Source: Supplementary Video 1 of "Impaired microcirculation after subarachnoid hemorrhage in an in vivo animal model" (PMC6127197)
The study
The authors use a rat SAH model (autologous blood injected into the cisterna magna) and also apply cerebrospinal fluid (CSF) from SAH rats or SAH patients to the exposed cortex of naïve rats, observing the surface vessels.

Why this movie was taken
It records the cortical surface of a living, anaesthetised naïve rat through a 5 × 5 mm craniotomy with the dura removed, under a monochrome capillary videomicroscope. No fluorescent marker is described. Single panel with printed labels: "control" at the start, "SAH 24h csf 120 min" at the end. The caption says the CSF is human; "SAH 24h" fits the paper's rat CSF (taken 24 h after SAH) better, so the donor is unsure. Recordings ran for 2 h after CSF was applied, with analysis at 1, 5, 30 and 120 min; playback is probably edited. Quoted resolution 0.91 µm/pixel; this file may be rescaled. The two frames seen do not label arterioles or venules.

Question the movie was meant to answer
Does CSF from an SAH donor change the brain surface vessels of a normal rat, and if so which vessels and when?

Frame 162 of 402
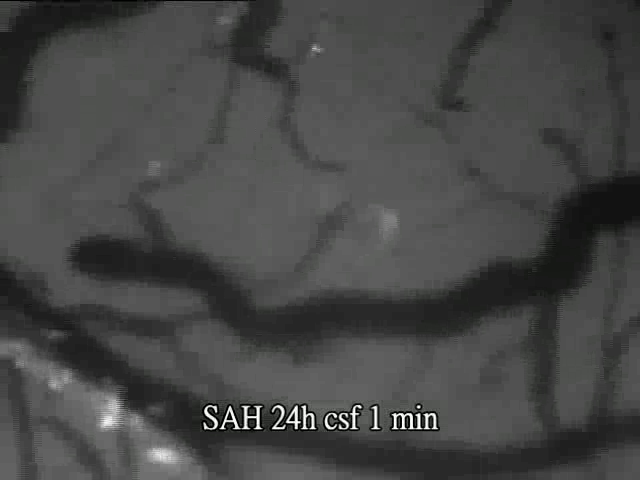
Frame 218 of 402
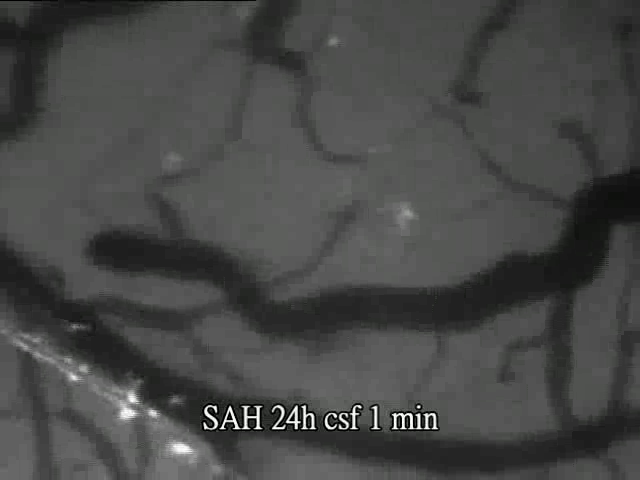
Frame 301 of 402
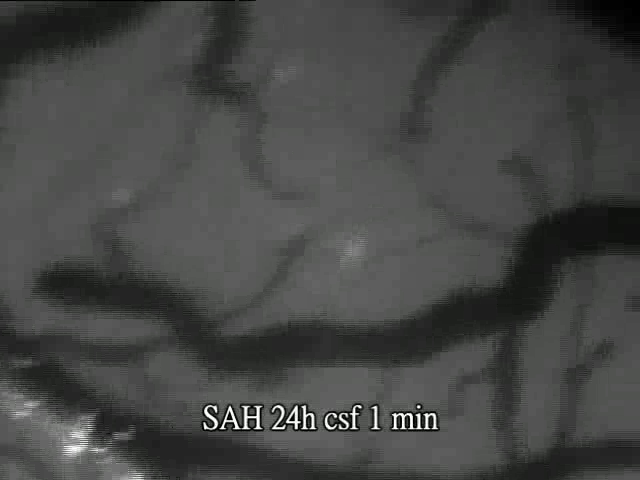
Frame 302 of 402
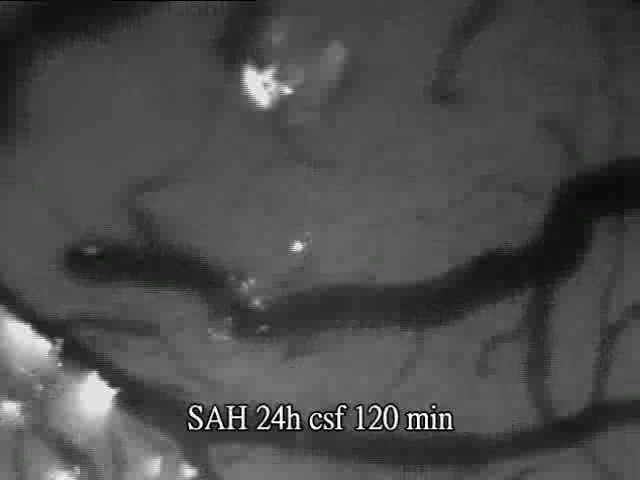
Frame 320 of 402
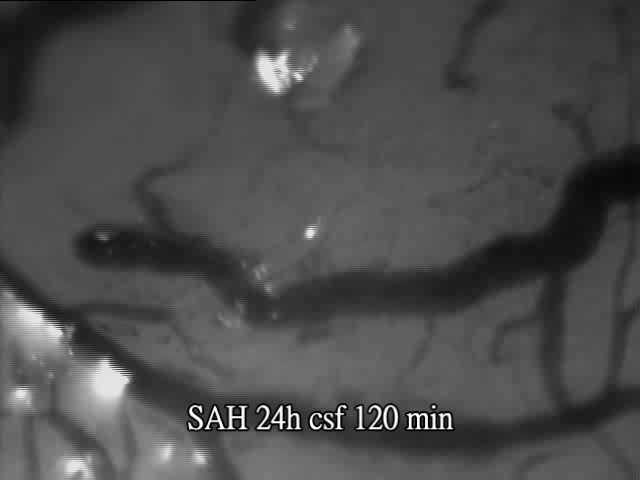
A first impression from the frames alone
The closure advances in steps that stop at branch points. Seen: at control the vessel is continuous from the trunk, across the vein, to its fork. At 1 min the long limb and side branch are gone, and a filled stub ends at about the old fork. Between trunk and vein, the filled column is thicker up to the fine daughter and thinner beyond it. By 120 min that thinner part and the stub are gone, and the column ends bluntly at about the daughter's origin, with the daughter still traceable. Inference: branches that still carry flow may keep the vessel open up to their origin while unperfused reaches close. A filled, nearly blind stub at 1 min would then hold slow or stagnant blood, which was later squeezed out or cleared. Locally different muscle tone or a plug lodged beyond a branch are alternatives. The background predicts a vessel response but not boundaries at branch points.

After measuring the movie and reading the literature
A closing brain arteriole empties beyond a branch
Two hours after fluid from a brain-bleed donor was put on one rat's cortex, the blood in one small artery stopped abruptly at a tiny side branch that still held blood, and two figures of the paper show a similar arrangement without comment.

What cannot be tested comes first. Flow, plasma, clot and the times between 1 and 120 min are not in this file, and it shows one arteriole. The one statistical test available, whether the two column ends lie at branches more often than chance, was inconclusive (joint p 0.045-0.11).

The vessel leaves the diagonal trunk, passes the winding vein and forks. Before the donor fluid it is filled with blood throughout. The strongest part of the observation holds. At 120 min the column from the trunk stops bluntly where a fine daughter leaves, and that daughter still holds blood. The end appears in 101 of 101 usable frames at the same place, and in 0 of 138 control frames; this is one event seen many times. At 1 min the vessel is already slightly thinner beyond the daughter and clearly so beyond the vein, while two nearby venules kept their width, so poor focus is not the cause.

Two parts need correction. First, the stub left at 1 min does not end at the old fork. The fork maps about 32 pixels further on; the stub ends 4-12 pixels from a different fine daughter, which is not visible at that time. Secondly, 'advances in steps' is not shown: only three moments exist, and within the 1-min clip the stub end does not move.

The source paper helps more than its text suggests. It reports constriction and total occlusion by vessel class, never where the column ends. Yet in Fig 6B, at 1 min, a parent becomes thread-thin beyond a hooked daughter, and in Fig 6C, at 120 min, its blood ends at that daughter. Fig 8C2 is similar. These panels were chosen by the authors and read by eye. In Fig 6 the vessel refilled after saline, which argues there for reversible narrowing; Fig 9 shows fibrin after human CSF, so a plug stays possible.

My reading is that constriction empties the far reach of red cells while the stretch leading to a blood-holding daughter stays filled. That flow in the daughter does this is inferred. A plasma-filled, open parent is a serious rival, since red cells can all follow one branch; 'closure' is safer written as loss of the blood column.

General flow physics makes such a boundary unsurprising, and I found no paper stating it for arterioles exposed to SAH fluid. I call it a new case of a known kind. Labelled plasma and wall imaging across many arterioles, scoring every end against branch positions, would decide it.

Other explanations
1. Parent lumen open but holding only plasma. ~25% as the main account in the movie. For: bright tube beyond the branch in Fig 6C; all-or-nothing cell separation is known. Against: at most a faint pale track in the movie, with an ambiguous cross-profile. It can coexist with constriction.
2. Clot or platelet plug just beyond the branch. ~20%. For: fibrin-positive cortical vessel 24 h after human CSF (Fig 9); a review cites microthrombi in 30% of pial arterioles after SAH. Against: refilling after saline in Fig 6D-F, which is another preparation. No label in the movie.
3. Chance placement of the ends. ~15%: joint p 0.045-0.11 in the movie; the two figure panels lower it but were not randomly sampled.
4. Imaging artefact. Under 5% for the 120-min end (101 of 101 frames, 0 of 138 in control); ~10-15% for the exact stub tip, beside a glare spot.
5. Local muscle tone at the branch mouth: not separable from the best explanation.
These plausibilities overlap and do not sum to 100%.

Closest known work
Nearest: PMC6127197 (opened), the same experiment: constriction and total occlusion reported, branch boundary visible in figures but not described or measured. Left as new: only the description that, in 1 movie vessel and 2 figure panels, the filled column ends at a daughter that still holds blood.
PMC8395146 (opened): mouse SAH, two-photon; 'bottleneck' constriction (massive narrowing ending in almost unchanged diameter, 8%). Same: abrupt change along a pial arteriole. Differs: the passages read do not tie it to a side branch; SAH rather than applied CSF.
PMC4552763 (opened): simulated plasma skimming in 20-32 micron arterioles; at 6:1 flow ratio only plasma enters the low-flow branch. Same: the cells can all follow one branch. Differs: no constriction, no brain.
PMC4037567 (opened, passages): review; microthrombi in 30% of pial arterioles after SAH; no branch rule in the passages returned.
PMC11213206 and PMC6206133 (opened, passages): nothing on branch boundaries found.
PMC6971292 (abstract only): sphincters where capillaries leave penetrating arterioles; a different site.

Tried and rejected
Against the first reading: the stub end did not move within the 1-min clip; the stub does not end at the old fork; the daughter nearest the stub end is not visible; the stub is darker far than near; the step at the trunk-side daughter at 1 min passes the end detector in only 8 of 98 frames; chance joint p 0.045-0.11. Focus loss as cause of narrowing: rejected, two venules unchanged. A bright empty tube in the movie at 120 min: ambiguous profile, not claimed. My earlier note that Fig 6B shows one continuous thinned vessel was incomplete: its calibre drops at the hooked daughter. Literature for branch-bounded closure: seven searches, none found; one on red-cell distribution gave the general mechanism only. Flow was not measured: interlaced, compressed clips. Figure files were not in the sandbox, so panels were read by eye.

